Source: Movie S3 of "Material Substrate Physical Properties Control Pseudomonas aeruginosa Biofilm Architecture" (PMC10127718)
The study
The authors coat the floor of microfluidic channels with thin poly(ethylene glycol) diacrylate (PEGDA) hydrogels, made from precursors of different chain length and concentration so that their mesh size and stiffness vary. They seed P. aeruginosa on them under flow and study surface motility and biofilm formation.

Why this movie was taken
It belongs to the single-cell measurements of twitching, the surface movement powered by type IV pili. Left panel: gel from 6 kDa precursor at 10% wt/vol; right panel: gel from 0.7 kDa precursor at 20% wt/wt. The strain is probably the ΔfliC mutant (no flagellum) used for these measurements; the caption does not say. Phase contrast, 20× objective; cells are dark on a grey background, with no fluorescent marker. Coloured lines drawn over the images are probably the tracked paths of individual cells (not explained in the caption). One image every 30 s for 1 h, under slow flow of LB medium, after 30 min of adhesion and a wash. Printed clock 0 to 3600 s; scale bar 50 µm.

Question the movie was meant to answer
How do single cells move on each of the two hydrogels over one hour, and does their movement differ between them?

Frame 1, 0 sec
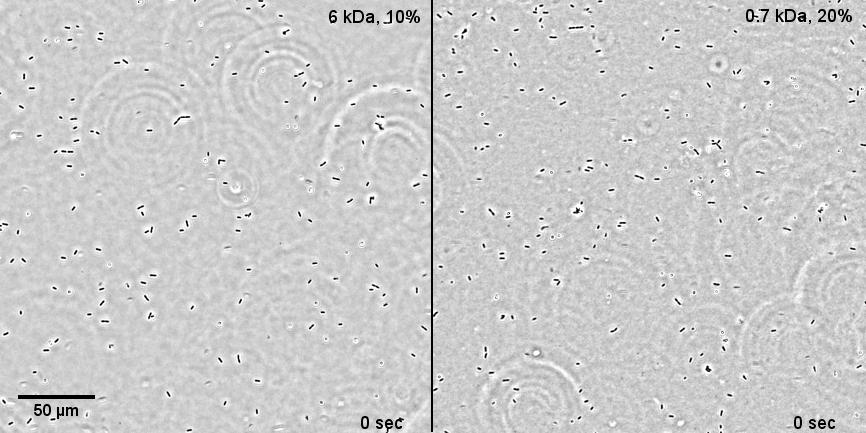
Individual *Pseudomonas aeruginosa* cells have settled on two PEGDA hydrogels and are at the sparse, single-cell stage that precedes any biofilm. These cells move over surfaces with type IV pili. In other work, the motor PilB extends pilin filaments, mostly from the poles, the filament grips the surface, and PilT pulls it back in, dragging the cell forward in jerks. That stroke works only if the pilus holds its anchor and the body's own adhesion is weak enough to yield, so the gel can affect both sides of the contest. The long 6 kDa chains at 10% should give a looser, softer network, and the short 0.7 kDa chains at 20% a tighter, stiffer one. If the strain is ΔfliC, as is likely, swimming cannot contribute, though slow flow could still push loosely held cells.

At time zero both gels carry broadly similar numbers of scattered rods, most lying flat along their length. Some appear as small dots, probably cells tethered upright by one pole. Longer rods and end-to-end pairs suggest cells in or just after division, and only a few tight clusters exist, notably on the 0.7 kDa gel. No tracks are drawn yet, and a single frame cannot show who is moving.

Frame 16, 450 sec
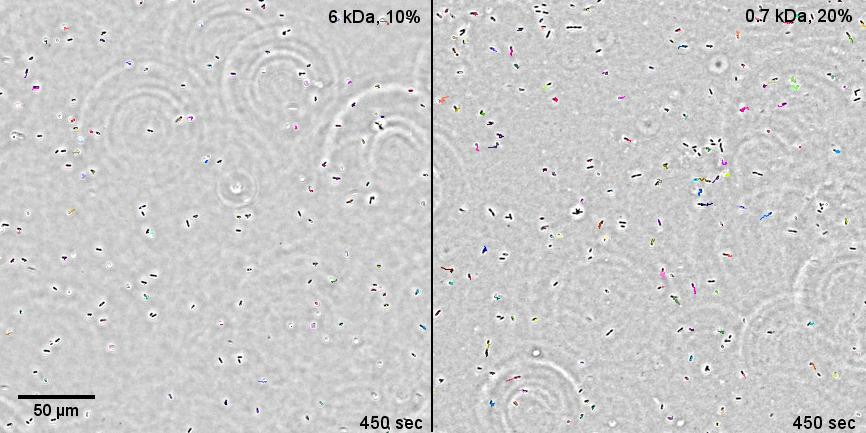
Some cells are now crawling, and they already travel farther on the tighter 0.7 kDa gel. There, several flat rods have moved about one to three body lengths in 450 s, leaving short, fairly straight tracks, while others double back within a small knot. The headings run along several different axes, even between neighbours, which argues against flow pushing the cells and fits pili pulling from one pole and then another. One small, dot-like cell wanders back and forth over several micrometres, so upright attachment does not prevent displacement.

On the 6 kDa gel, attachment itself is changing. The number of dark, flat rods falls by almost a third (about 112 to 79), against about a tenth on the other gel. Many of these rods turn into haloed dots on the same spot, probably tilting up on one pole, and a few vanish, probably released. Most tracks there stay within about a body length, as expected of cells pivoting or tugging without net advance.

The stiffer network perhaps gives retracting pili a firmer anchor. Stronger hold by one pole on the looser gel could also keep cells in place, and these tracks cannot separate the two.

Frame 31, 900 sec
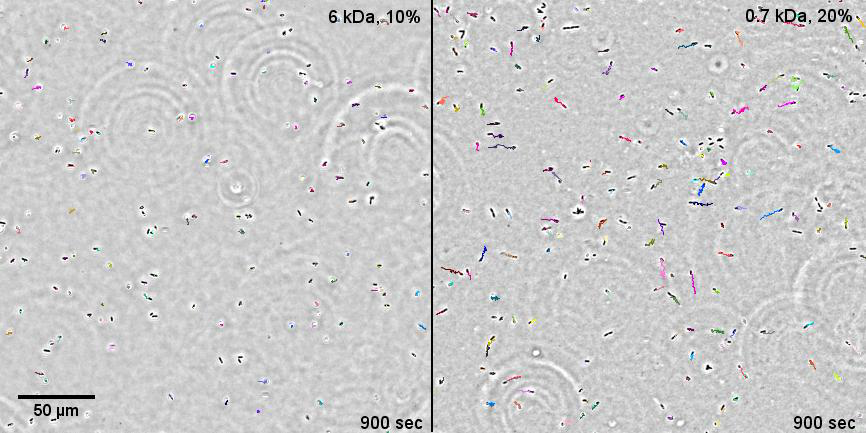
On the 0.7 kDa gel, twitching cells keep gaining ground, and several rods that were still at 450 s have now set off, so movement is intermittent rather than confined to a fixed mobile subset. About twice as many paths lengthen by more than 2 µm as in the first 450 s. The longest reach roughly 15 to 18 µm, several body lengths. They also grow unevenly: one far-travelling rod made most of its new advance before about 660 s, then nearly stopped. Even this cell averages only about 1 µm per minute, whereas labelled *P. aeruginosa* pili retracted at about 0.2 µm per second in one study (PMC11868832). Pulls are therefore probably brief, separated by pauses or opposed by other pili, which would also explain the zigzags.

The compact star-shaped cluster stays put, while rods in a looser group nearby become more dot-like, probably tilting up on one pole.

On the 6 kDa gel, tracks thicken into small knots but rarely lengthen, so those cells jiggle or pivot near one spot. Flat rods keep declining there, more slowly than at first. The cells remain displaced only locally; whether pilus grip or body adhesion limits them stays open.

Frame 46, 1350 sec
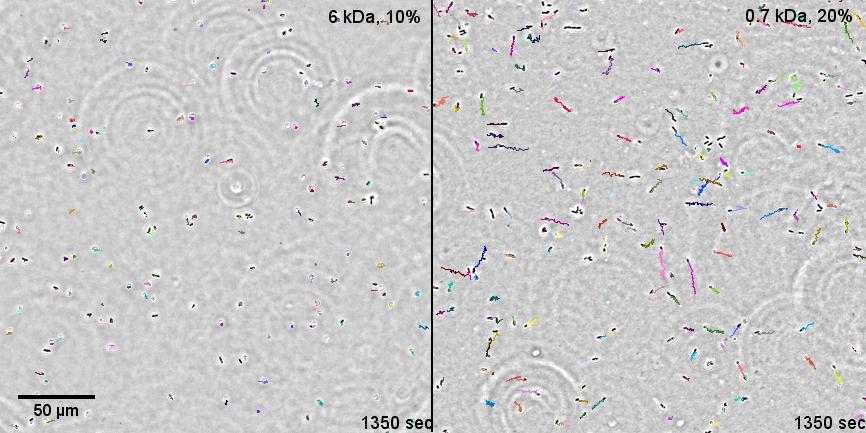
On the tighter 0.7 kDa gel, twitching now overlaps with growth, and dividing cells become new sources of movement. One long rod splits between about 1080 and 1110 s, and its daughters move apart in opposite directions, with centres about 5 µm apart at 1140 s and about 10 µm by 1350 s. Elongation alone would probably not open that gap so quickly. Each daughter is perhaps pulled outward by pili at its old pole, and opposed headings again argue against flow. A second elongated pair also separates.

Established movers keep going unevenly: the longest path grows from about 18 to 27 µm, and another cell's from about 4 to 13 µm. Not every cell stays attached. The cell that made the longest path is gone from its end between about 1290 and 1350 s, so even a far-travelling cell can be lost, probably into the flow. One trackless rod also turns, then disappears by 1140 s. Meanwhile a small cell that began beside the star-shaped cluster has apparently moved about 8 µm away from it.

On the 6 kDa gel, tracks still hardly lengthen, so the difference in net travel widens. Time alone has not freed those cells, but grip versus body adhesion remains unresolved.

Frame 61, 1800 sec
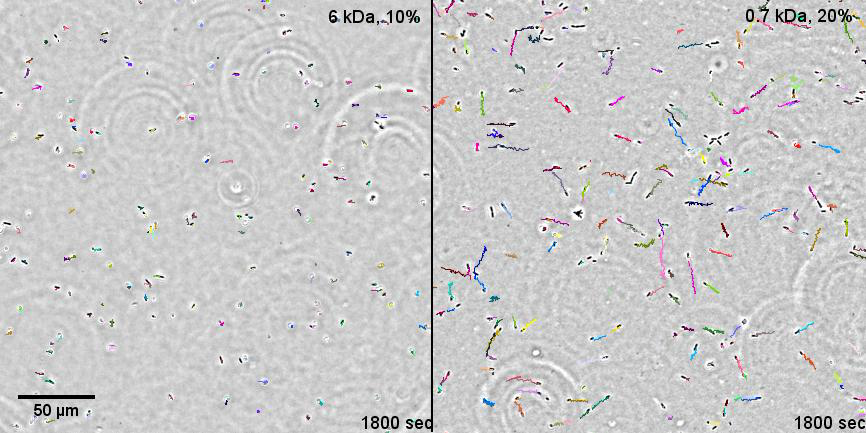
Twitching on the tighter 0.7 kDa gel remains a patchwork of runs and stalls, with about as many paths lengthening as in the previous 450 s. The longest path no longer grows because its cell has gone. Another far traveller gains about 5 to 7 µm, mostly by about 1650 s, and a rod near the right edge extends its path from roughly 6 to 10 µm. Several cells with little earlier travel now make new runs. Having moved far therefore does not predict moving next, as expected if pulling depends on which pili happen to be attached.

Moving cells also run into neighbours. One rod, having crawled about 15 µm since about 720 s, reaches a long, bent rod that is probably two unseparated daughters. The two bodies touch end to end and pile up into a compact shape around 1650 s, then swing into a V by 1740 to 1800 s. One arm of the V is the arriving rod and the other the long pair, so contact between cells, with pili pulling on either, could drive the swing. The star-shaped cluster stays anchored but becomes denser, perhaps as cells tilt inward or multiply.

On the 6 kDa gel, cells still mostly jiggle within about a body length. Half an hour of contact has brought no general onset of travel there, so the contrast looks persistent rather than a delayed start.

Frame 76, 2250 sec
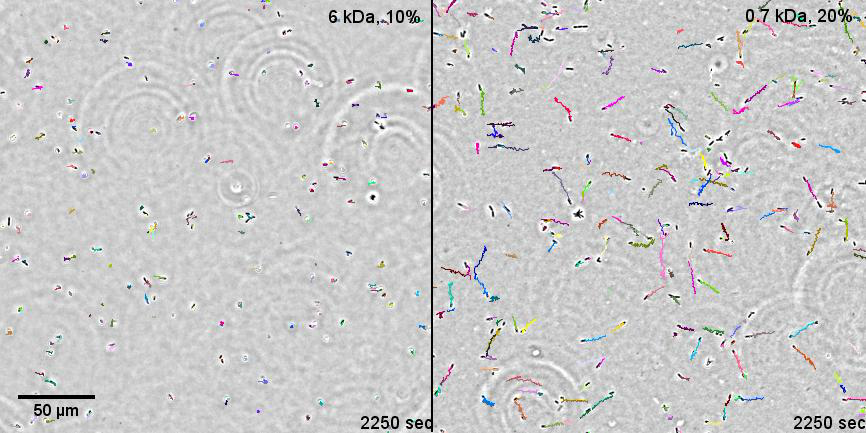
Twitching on the tighter 0.7 kDa gel continues at about its earlier overall pace. Some 80 stretches of path lengthen by more than 2 µm in these 450 s, much as before, although the longest older paths add little. The cells doing the travelling keep changing, and some long paths have stopped because their cell left rather than because twitching failed.

Attachment is still changing. The V comes apart as the arriving rod and the long, arc-shaped pair separate by about 1950 s. By 2070 s the short rod is back at the end of its own path, apparently a jump of several micrometres within 30 s, and the pair vanishes between 2070 and 2100 s, probably peeling into the flow. Only one of the two partners is lost, so neighbours in contact do not share the same hold. In contrast, an upright, haloed cell in the lower part of this gel tips over by 1950 s and then lies flat as an elongated rod, so upright attachment is reversible. The star-shaped cluster stays anchored.

On the 6 kDa gel, cells still jiggle in place, and a rod near the edge shortens into a haloed dot, probably tilting up. Holding on there clearly does not require travelling.

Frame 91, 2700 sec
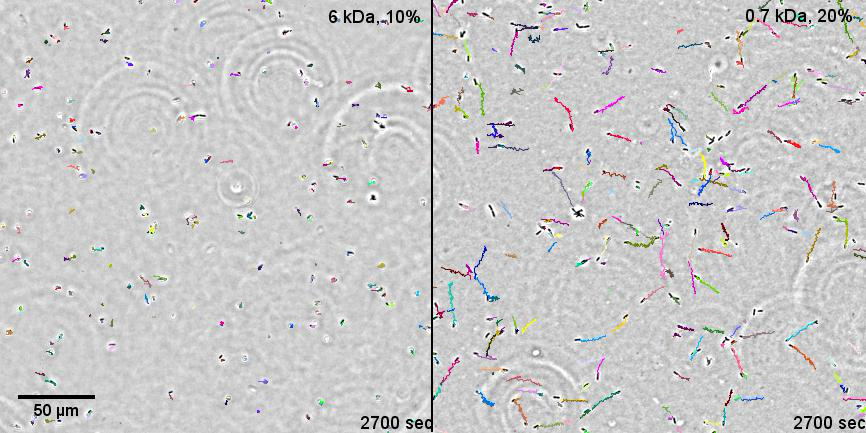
Twitching on the tighter 0.7 kDa gel stays as active as in the preceding 450 s, with different cells taking their turns. A rod in the upper-left part of this gel adds about 7 µm, mostly by about 2460 s, and one near the left edge extends its path by roughly 12 µm, mostly between about 2430 and 2610 s. Runs of this size, starting at different times in different cells, fit pulling by each cell's own pili rather than a shared push from the flow.

One of these cells joins the star-shaped cluster. Its body stays distinct as it closes in over about 25 µm of fairly straight travel, touches the edge of the cluster at about 2610 s, and has become one more arm of the star by 2700 s. The cluster therefore gains members by arrival, perhaps as well as by the growth suggested earlier. In other work, pili bind one another and neighbouring cells as well as surfaces, so they could help hold an arriving cell, but this movie cannot show it. The cluster itself remains anchored.

On the 6 kDa gel, a few cells shift by a few micrometres, but most still jiggle in place, so their weak net travel persists.

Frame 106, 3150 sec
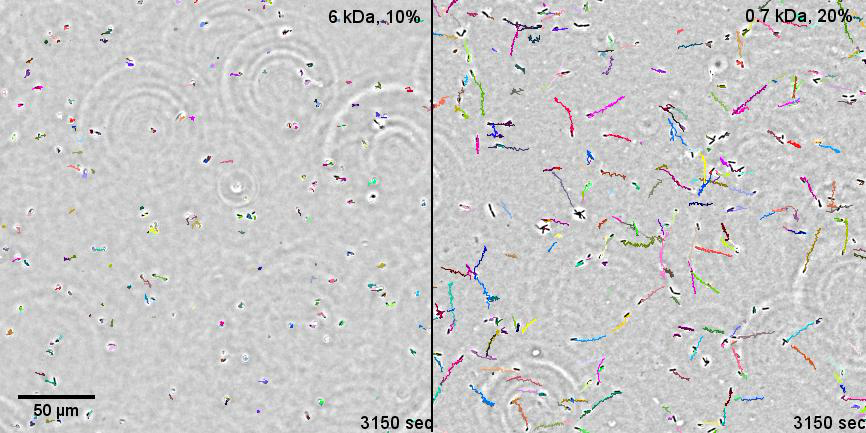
On the tighter 0.7 kDa gel, twitching continues at close to its earlier pace, while attached cells keep reorganising. A small rod in the lower part of this gel advances roughly 8 µm, mostly between about 2850 and 3030 s, and several other paths add 7 to 10 µm. These fit brief runs of pilus pulls, again in cells scattered across the gel.

Near the middle, an elongated rod already kinked at 2700 s is sharply bent by about 2940 s, now a few micrometres from the end of its drawn path. It is probably a dividing pair hinged at its septum, and it is still attached. Its path stopped although the cell moved, so stalled tracks partly understate movement when cells divide or bend.

The looser group beside the anchored star-shaped cluster now shows several rods in its own star-like arrangement. A neighbouring rod closes up against it by about 2910 s, so arrival probably contributes along with tilting and division.

On the 6 kDa gel, cells remain attached but still mostly jiggle within about a body length, so the contrast in net travel persists.

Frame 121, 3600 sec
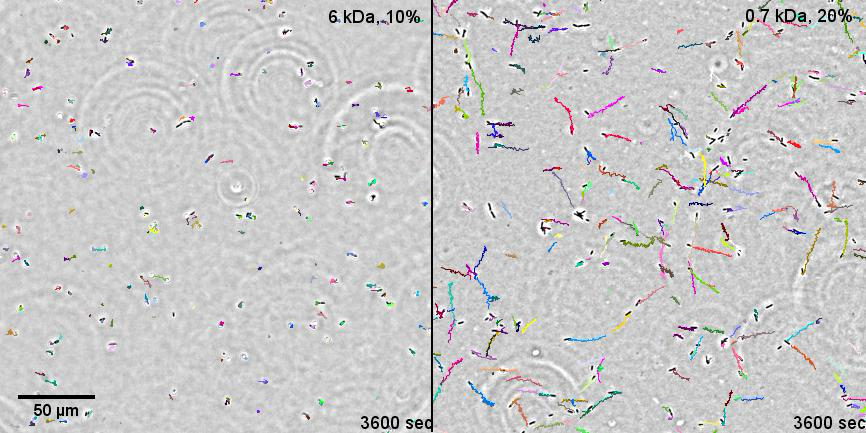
In the last stretch, twitching on the tighter 0.7 kDa gel slows only slightly, while growth and release continue. A cell in the upper-left part of this gel extends its path by about 10 µm. The sharply bent pair near the middle, attached at 3180 s, is gone by 3210 s, the second long, bent pair to be lost; a bent body perhaps touches the gel over less of its length. Another cell near the left edge disappears between 3510 and 3540 s. Both were probably released, while paths stay drawn, so the tracks record past travel rather than who remains.

Near the upper right, a loose group now shows more separate short rods, probably daughters that stay close after division. Near the left edge, a long rod shows a gap at mid-length by about 3240 s, as expected at a closing septum, but its halves stay end to end.

On the 6 kDa gel, cells still jiggle in place, yet at least one long rod is kinked, perhaps at a division site. The short net shifts there lean in one direction more than any other, so flow may nudge weakly held cells.

Over the hour, many cells on the tighter gel travelled several body lengths, while most on the looser gel stayed within one or two. Because stiffness and mesh size changed together, the movie cannot say which matters, or whether pilus grip or body adhesion limits movement.

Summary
*Pseudomonas aeruginosa* cells probably move here by twitching: in other work, type IV pili extend, grip the surface and retract, and the body advances only when grip overcomes its adhesion. At 0 s, both gels carry similar, sparse populations of mostly flat rods. By 450 s, cells on the tighter 0.7 kDa gel have moved one to three body lengths, and by 900 s the longest paths reach 15 to 18 µm. Individual cells alternate runs with stalls, but the population's rate of new travel stays about level from 900 to 2700 s and falls only slightly by 3600 s. Headings spread over all directions argue against flow as the main driver. Growth continues meanwhile: one pair of daughters forms at about 1100 s and is 10 µm apart by 1350 s. Some cells vanish, probably released, including the one with the longest early path and two long, bent pairs. A star-shaped cluster stays anchored and gains a cell that crawled to it. On the 6 kDa gel, dark flat rods drop by about a third within 900 s, largely because many become haloed dots, probably tilting up on one pole; most cells then jiggle within about a body length.

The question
Cells on the 0.7 kDa, 20% gel travel several body lengths in intermittent, often fairly straight runs, while most cells on the 6 kDa, 10% gel move back and forth with little net advance. The movie answers the descriptive question clearly for these two fields: from 900 s on, each 450 s brings roughly five times more new travel on the 0.7 kDa gel. It answers the cause only partly. Mesh size and stiffness differ together, pili are unseen, and this movie has no pilus mutant. A companion movie of gels with similar modulus still shows wild-type cells clumping on 6 kDa and spreading on 0.7 kDa, and a ΔpilTU strain, lacking retraction motors, clumping on 0.7 kDa. That points to pilus retraction and to something other than stiffness, perhaps mesh size. Stiffness can also matter: on polyacrylamide, twitching sped up from about 0.02 to 0.4 µm per minute as rigidity rose from about 3 to 80 kPa (PMC10259483). Tracks persist after cells leave and may miss bending or dividing cells, so path counts are not counts of moving cells.

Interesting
First, daughters on the 0.7 kDa gel moved apart from about 5 µm at 1140 s to about 10 µm at 1350 s. Division may free opposed polar pili to pull each daughter separately. The separation is clear, the mechanism a guess; compare dividing *pilA* and *pilT* mutants, with labelled pili.

Second, flat rods on the 6 kDa gel fell from about 112 to 79 by 450 s, while the total including haloed dots fell much less. Cells probably tilt upright there, held by one pole, and so jiggle without travelling; their short net shifts also favour one direction, perhaps that of the flow. Confidence is moderate for tilting and low for flow, because the flow direction is not marked; score orientation by confocal imaging, then reverse or stop the flow.

Third, one cell on the 0.7 kDa gel crawled about 25 µm and joined the star-shaped cluster between about 2610 and 2700 s, while another cell beside it had apparently moved away by 1350 s. Twitching may both recruit cells to clusters and disperse them. The arrival is clear, but it is one event; mix two fluorescent strains, image faster, and compare arrivals with chance encounters.

